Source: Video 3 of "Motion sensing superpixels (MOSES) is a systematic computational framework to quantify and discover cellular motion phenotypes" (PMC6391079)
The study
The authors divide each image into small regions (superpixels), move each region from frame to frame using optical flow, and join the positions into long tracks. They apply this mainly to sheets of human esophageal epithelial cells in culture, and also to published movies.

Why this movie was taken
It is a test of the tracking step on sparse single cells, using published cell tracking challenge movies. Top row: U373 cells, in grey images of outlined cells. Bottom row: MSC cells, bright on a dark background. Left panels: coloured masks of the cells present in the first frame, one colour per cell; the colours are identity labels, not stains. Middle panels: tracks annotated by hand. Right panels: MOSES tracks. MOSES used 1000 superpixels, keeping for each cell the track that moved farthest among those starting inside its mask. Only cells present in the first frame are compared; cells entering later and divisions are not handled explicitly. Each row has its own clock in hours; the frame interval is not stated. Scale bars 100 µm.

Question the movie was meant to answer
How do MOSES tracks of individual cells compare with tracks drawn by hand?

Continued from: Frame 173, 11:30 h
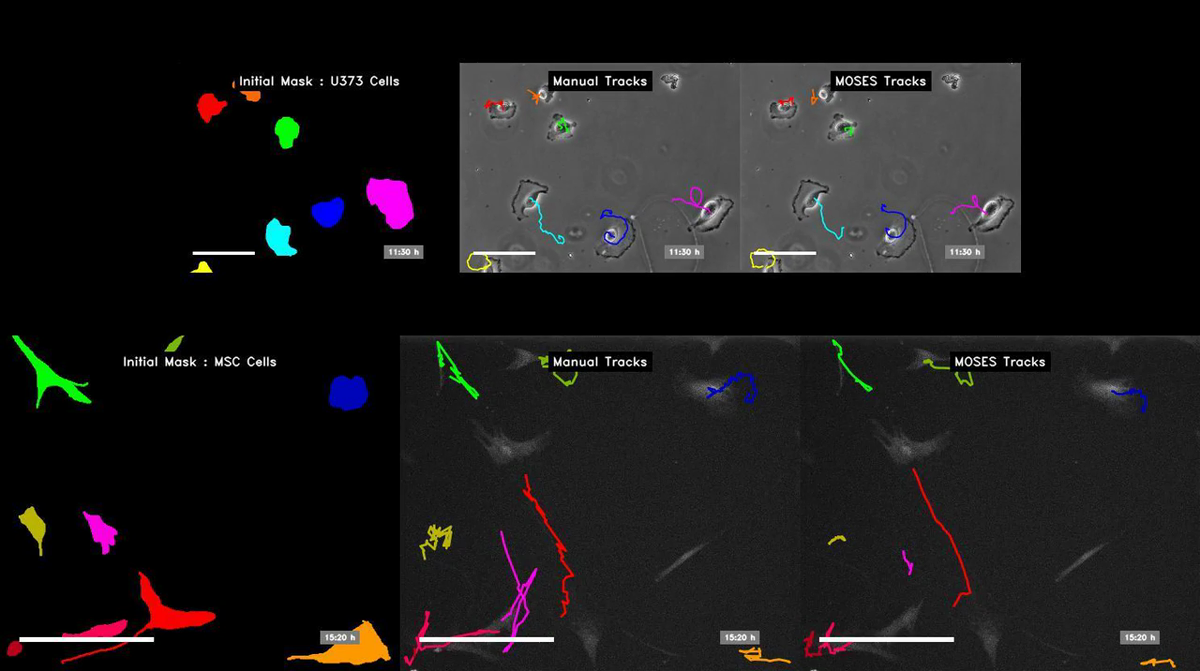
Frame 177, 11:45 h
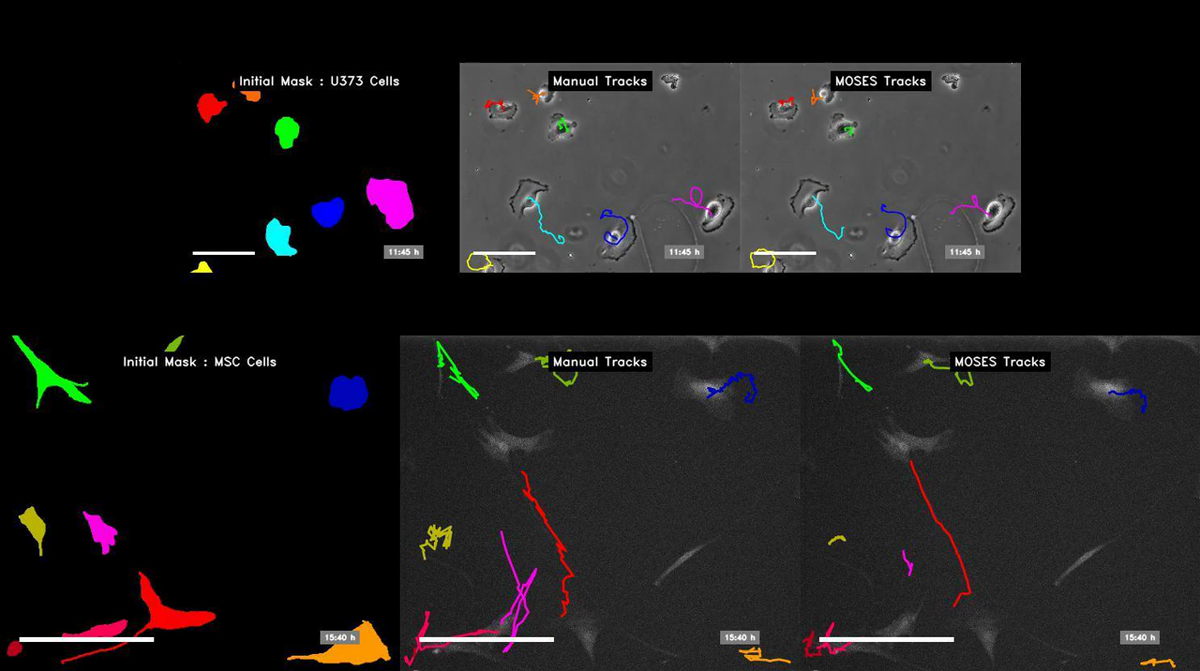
The winged MSC now clears its rear faster than it advances its body. Over 20 min on its own clock, the body shifts only about 3 µm, but the edge facing its old tail hollows into a notch between the body and one wing. Rear adhesions probably released there and contraction drew the edge in, while both wings stayed anchored.

The compact MSC keeps a faint, broad sheet on the side it moved away from, with its bright body almost still. The sheet was already there before this step and gains little, so its apparent growth comes mainly from brighter display; it is probably a thin lamella or a rear region not yet released. The newcomer barely moves, so its slide pauses.

The giant U373 cell's body becomes a more distinct, refractile oval within a narrow lamella. That fits contraction and thickening after its advance, with little further travel and no division.

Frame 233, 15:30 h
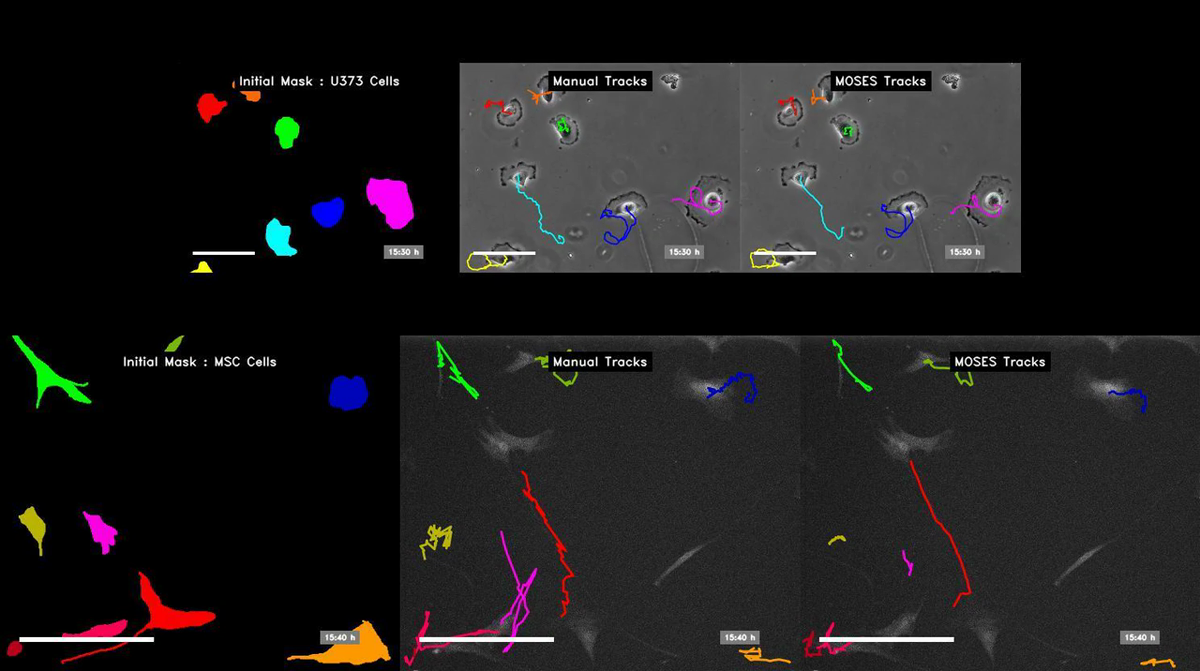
The giant U373 cell goes through another cycle of contraction and respreading, giving up its polarity instead of continuing its advance. Its narrow lamella shrinks until the body is a bright, compact ball at 13:00 h. By 14:00 h a rim surrounds it, and by 15:00 h a wide lamella does. At 15:30 h the rim on the side away from its neighbours is breaking up, so the spread is turning lopsided toward them. Loss of adhesion and contraction, then renewed actin protrusion, would explain this. The body stays single and ends within about 20 µm of its start, so mitosis again looks unlikely.

Its neighbour steers instead: the lamella swings round to a new side by 14:00 h, and the body then follows roughly 45–50 µm. The cell beyond keeps its heading for about 40 µm while its lamella narrows, then widens. Both tracks follow these two cells. The upper-left cell rounds abruptly at 13:15 h but is respreading by 14:00 h and ends with a rim all round.

The MSC sequence has ended at 15:40 h, so those cells' stillness is not arrest.

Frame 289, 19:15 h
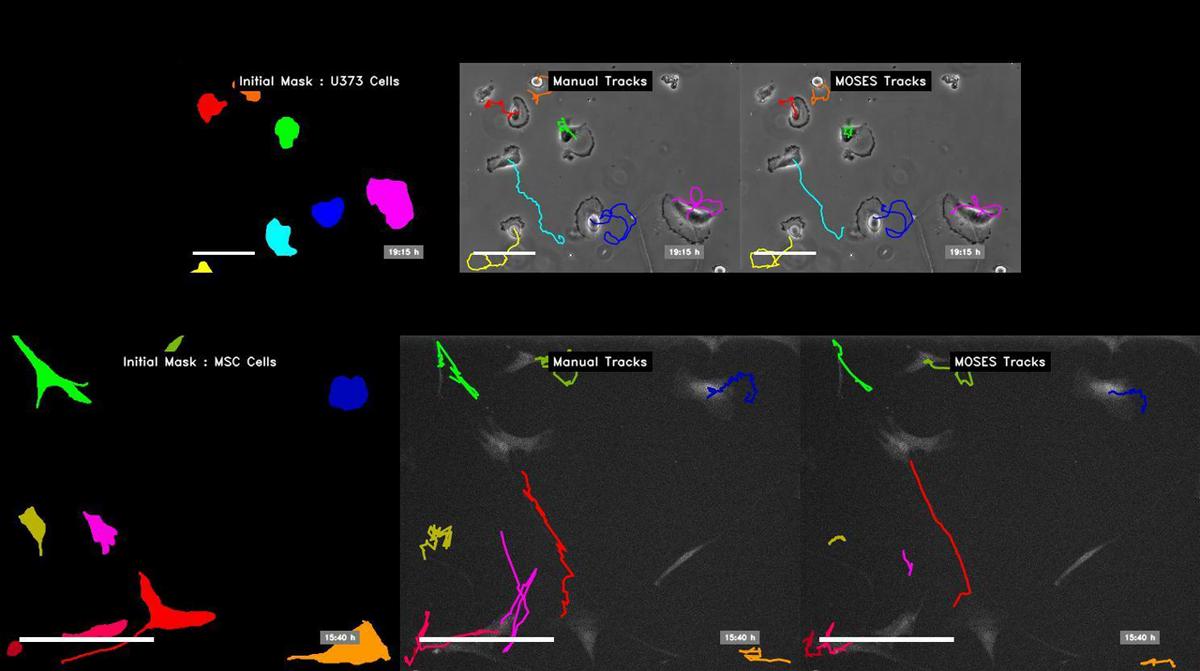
The giant U373 cell polarises without rounding up first. It withdraws the lamella on the side away from its neighbours by 16:00 h while the opposite rim holds, then from 16:45 h enlarges that remaining side into a fan that is very broad by 18:30 h, with a nearly straight rear edge. Its body follows by roughly 30 µm, giving a looped path. Losing one side seems to set the new front: probably contraction cleared it while actin protrusion persisted where adhesions held.

Its neighbour pulls in its lamella by 16:30 h, rebuilds it on the other side and travels about 60 µm that way, so it turns without becoming a bare ball. The cell beyond widens into a bow, then by 19:15 h narrows to a strip, probably by releasing its lateral adhesions. The lower-edge cell elongates, advances about 50 µm and becomes compact. Both tracks follow these cells. Near the top, another cell is a bright ball by 18:30 h and still is at 19:15 h, undivided so far.

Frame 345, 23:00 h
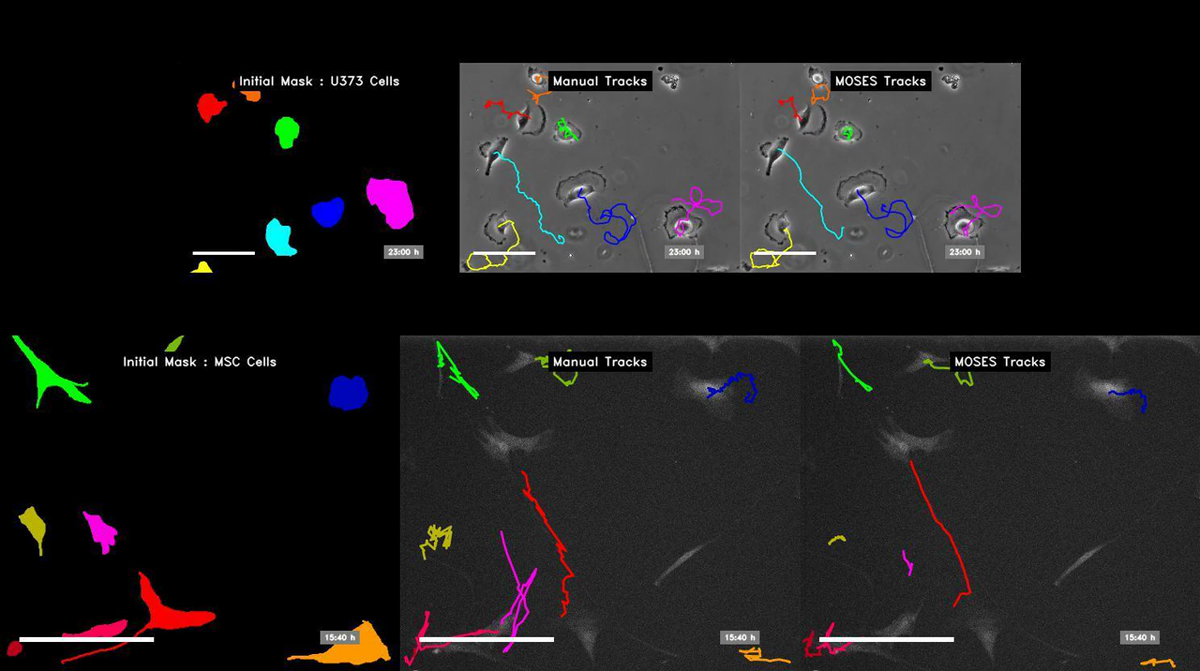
The giant U373 cell again loses its polarity instead of travelling on. Its fan narrows by 19:45 h, collapses to a small oval by 20:30 h and is a bright ball by 21:00 h. It puts out small protrusions at 21:30 h, and by 23:00 h a lamella surrounds it. Collapse takes about an hour but rebuilding about two, which fits quick contraction and adhesion release followed by slower actin-driven respreading. The body stays single, so mitosis again looks unlikely.

Its neighbour instead keeps a one-sided lamella, widens it into a crescent and moves roughly 50 µm behind it; both tracks follow.

The strip-shaped cell lengthens until one end comes within roughly 5–10 µm of the upper-left cell's lamella around 22:00–22:15 h, then shortens to a narrow body with a thin tail by 23:00 h. No overlap is visible, so contact-triggered retraction is only possible, through processes too thin to see, and this cell has narrowed without a neighbour before. The small cell near the top loses its broad lamella by 21:00 h and regains only a thin rim. The MSC panels remain ended.

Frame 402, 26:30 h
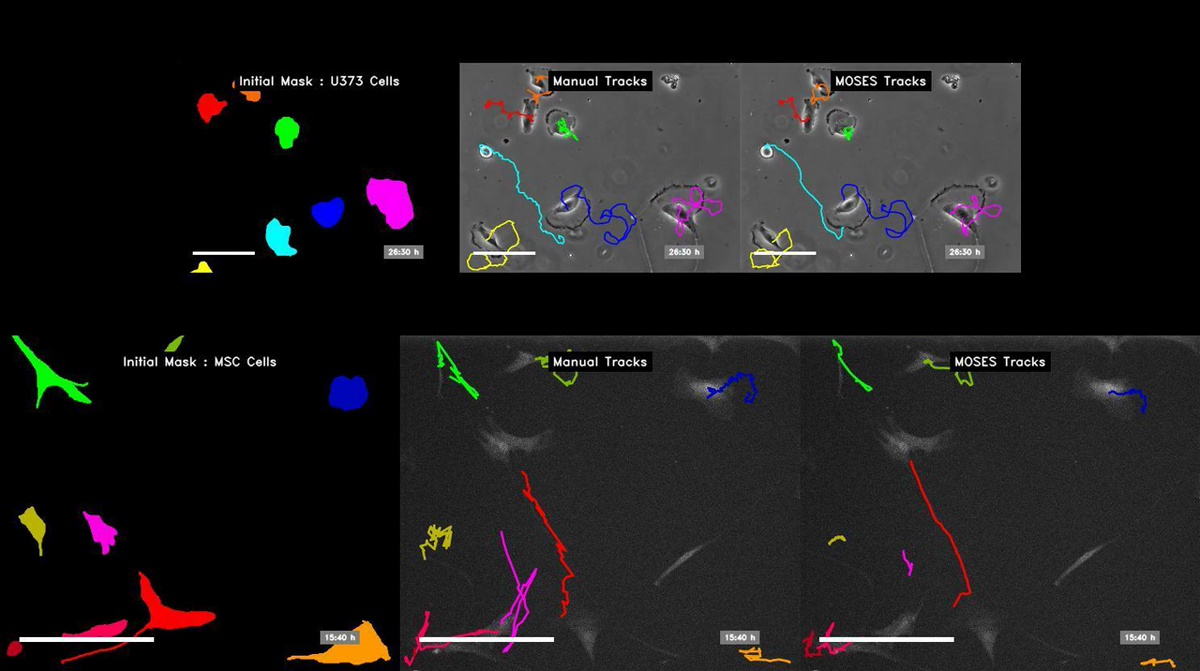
The U373 cells mostly change heading by moving their front rather than by travelling far. The giant cell first spreads on all sides to its widest at 24:15 h. By 24:45 h its lamella favours one side, and by 25:30 h the body has shifted about 15–20 µm toward it. The lamella then widens into a broad fan at 26:30 h with a straight rear. As before, actin protrusion probably persists where adhesions hold while contraction clears the other side.

Its neighbour moves its lamella from one side of the body to nearly the opposite side by 24:45 h, without collapsing. It then enlarges this front, and by 26:30 h the body starts to follow; both tracks turn with it.

The tailed cell broadens its lamella and loses its tail by 24:45 h, then becomes a bright ball by about 25:30–26:00 h. It has no contact then, so contraction with adhesion loss, or mitotic rounding, fits better than contact-triggered retraction; no division is seen yet. The upper-left and lower-edge cells narrow from broad to elongated shapes.

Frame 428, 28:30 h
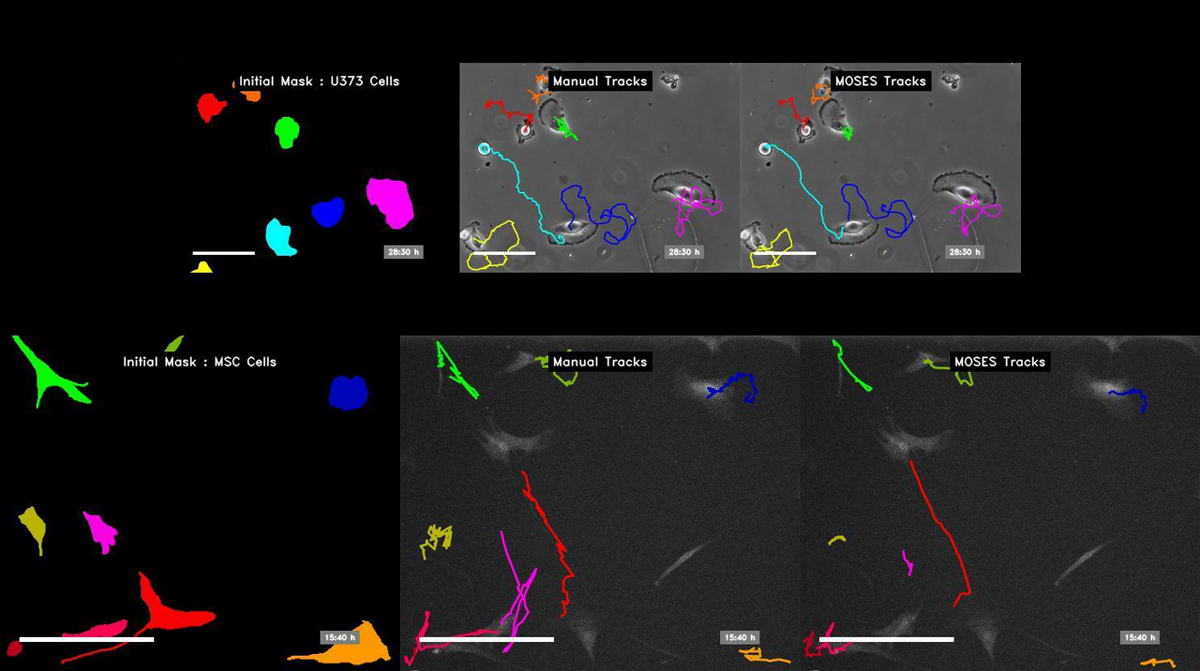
The giant U373 cell completes a polarise-then-release step. Its fan holds until 27:45 h while the rear is drawn into a point, as if a few last adhesions were resisting contraction; the body creeps about 15 µm forward meanwhile. Between 27:45 and 28:15 h the point retracts by nearly 30 µm and the body moves about 15 µm farther into the lamella, which is left as a broad crescent. The body thus covers in half an hour what had taken over an hour, which suggests that the held rear slows this cell. The point lay along a curved line on the substrate, perhaps a fibre or scratch that gripped it.

Its neighbour moves more steadily: the body follows the enlarged front by about 30 µm and turns its long axis along the crescent, and both tracks follow. Near the top, the small cell rebuilds a one-sided lamella.

The upper-left cell collapses from a strip to a bright ball between 27:15 and 27:45 h, and the lower-edge cell shortens by 28:30 h. The formerly tailed cell has now been a ball for more than two hours without dividing, so ordinary mitotic rounding looks less likely than sustained loss of adhesion, although mitotic arrest or dying remains possible.

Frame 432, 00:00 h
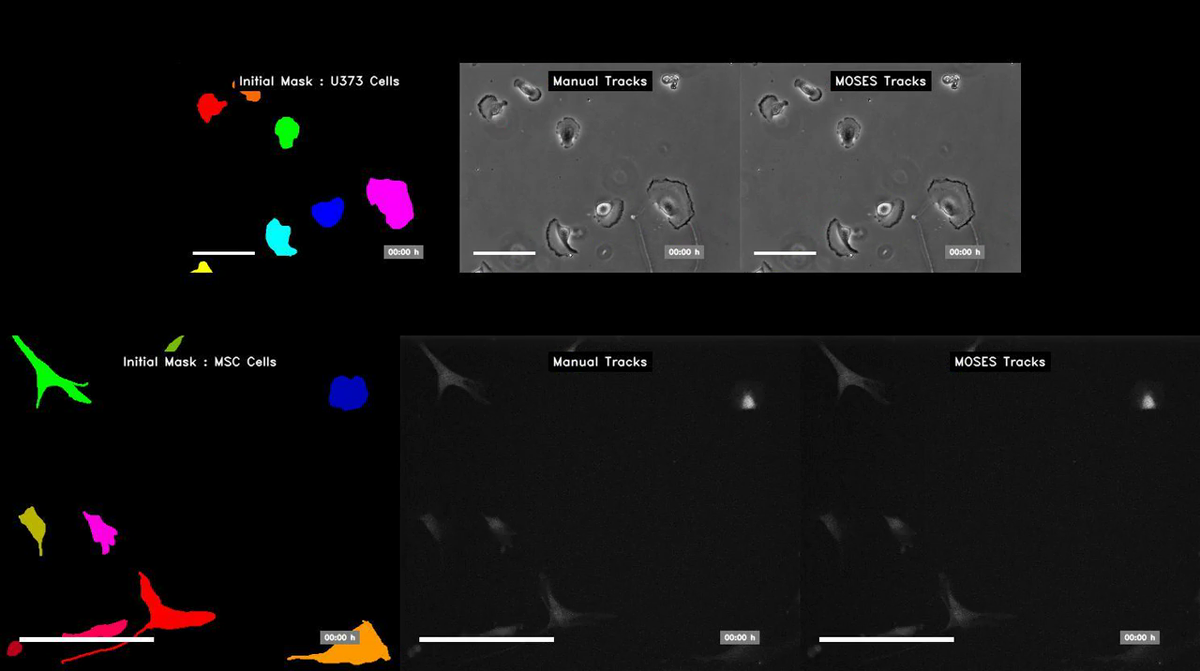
The cells have not reverted: both clocks return to 00:00 h and the tracks vanish, so the movie has restarted. The three-pronged MSC, the compact MSC and the spread U373 cells are back in their starting states, and this says nothing about how the rounded U373 cell would have fared after 28:30 h.

Set against the end state, this start separates motility from net migration. The U373 cell that began as a crescent near the lower edge ended roughly 190 µm away as a ball, whereas the giant cell remodelled repeatedly but finished only about 30 µm from its start. Probably the first kept its front-rear polarity, while the giant cell lost its own at each contraction. Both tracks capture this contrast.

The MSC that began three-pronged moved over 100 µm, its forked front renewing without losing heading. The compact MSC ended spread and fainter, consistent with thinning, although display scaling also changes and brightness cannot be compared directly.

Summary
Both cell types crawl singly, probably by actin-driven protrusion at the front and contraction with adhesion release at the rear. The U373 cells repeatedly polarise, contract and respread. The giant cell contracted to a compact shape at about 06:15, 13:00 and 21:00 h and respread each time; at about 16:00 h it only withdrew one side. It advanced mainly when its rear pulled in or released (05:15, 11:30 and 28:15 h) and finished only about 30 µm from its start. The cell that began as a crescent near the lower edge held its heading better, travelling about 190 µm before ending as a ball. No U373 division was seen.

On their own clock, the MSCs pulled long processes into spindles. The three-pronged cell became a spindle with a repeatedly forking front and moved over 100 µm, ending winged at 15:40 h. The fast MSC advanced to the lower edge of the field, turned back, touched the spindle's shaft and withdrew after about 11:40 h. The compact MSC spread and dimmed, through thinning, bleaching or display scaling. The return to 00:00 h is a replay.

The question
The movie answers it partly. For most U373 cells, MOSES tracks follow the main paths and turns drawn by hand (10:30 and 19:15 h), more smoothly but with some small loops reduced; agreement is weaker for the small cells near the top. For MSCs, agreement depends on the cell. The three-pronged cell's path matches well by 15:40 h, and its MOSES track often lies closer to the bright body than the hand track does. The fast cell's MOSES track stops after about 15 µm, against roughly 90 µm by hand by 07:00 h, and two other left-side tracks are shortened. At the lower-left corner one MOSES track moves on after its hand track has stopped, probably picking up a neighbouring cell. Faint signal and shape change probably caused these failures; this MSC set is known for low signal-to-noise, irregular shapes and bleaching (PMC10333123). Keeping the farthest-moving track may favour agreement, hand tracks also jitter, and no error is measured.

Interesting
1. The giant U373 cell collapses and respreads repeatedly, often with a new heading. Contraction may erase polarity memory. The cycles are clear, the mechanism is a guess, and this is one cell. Test: image actin, myosin and adhesions, then inhibit ROCK or myosin and measure collapse frequency and heading persistence.

2. The giant cell's pointed rear held until 27:45 h, then retracted nearly 30 µm within 30 min as the body moved about 15 µm, roughly twice its earlier pace or more. Rear detachment may limit its speed. Confidence is modest, because the body also crept forward before release and the rear lay on a line in the substrate that may have held it. Test: vary substrate adhesiveness or perturb focal adhesion turnover, with traction force microscopy.

3. The fast MSC withdrew after meeting or overlapping the spindle MSC. This could be contact inhibition of locomotion, but confidence is low: there was one encounter, the cell had reversed before, and the spindle was also moving. Test: compare reversal rates after many collisions with rates in isolated cells, and block N-cadherin or Eph signalling.

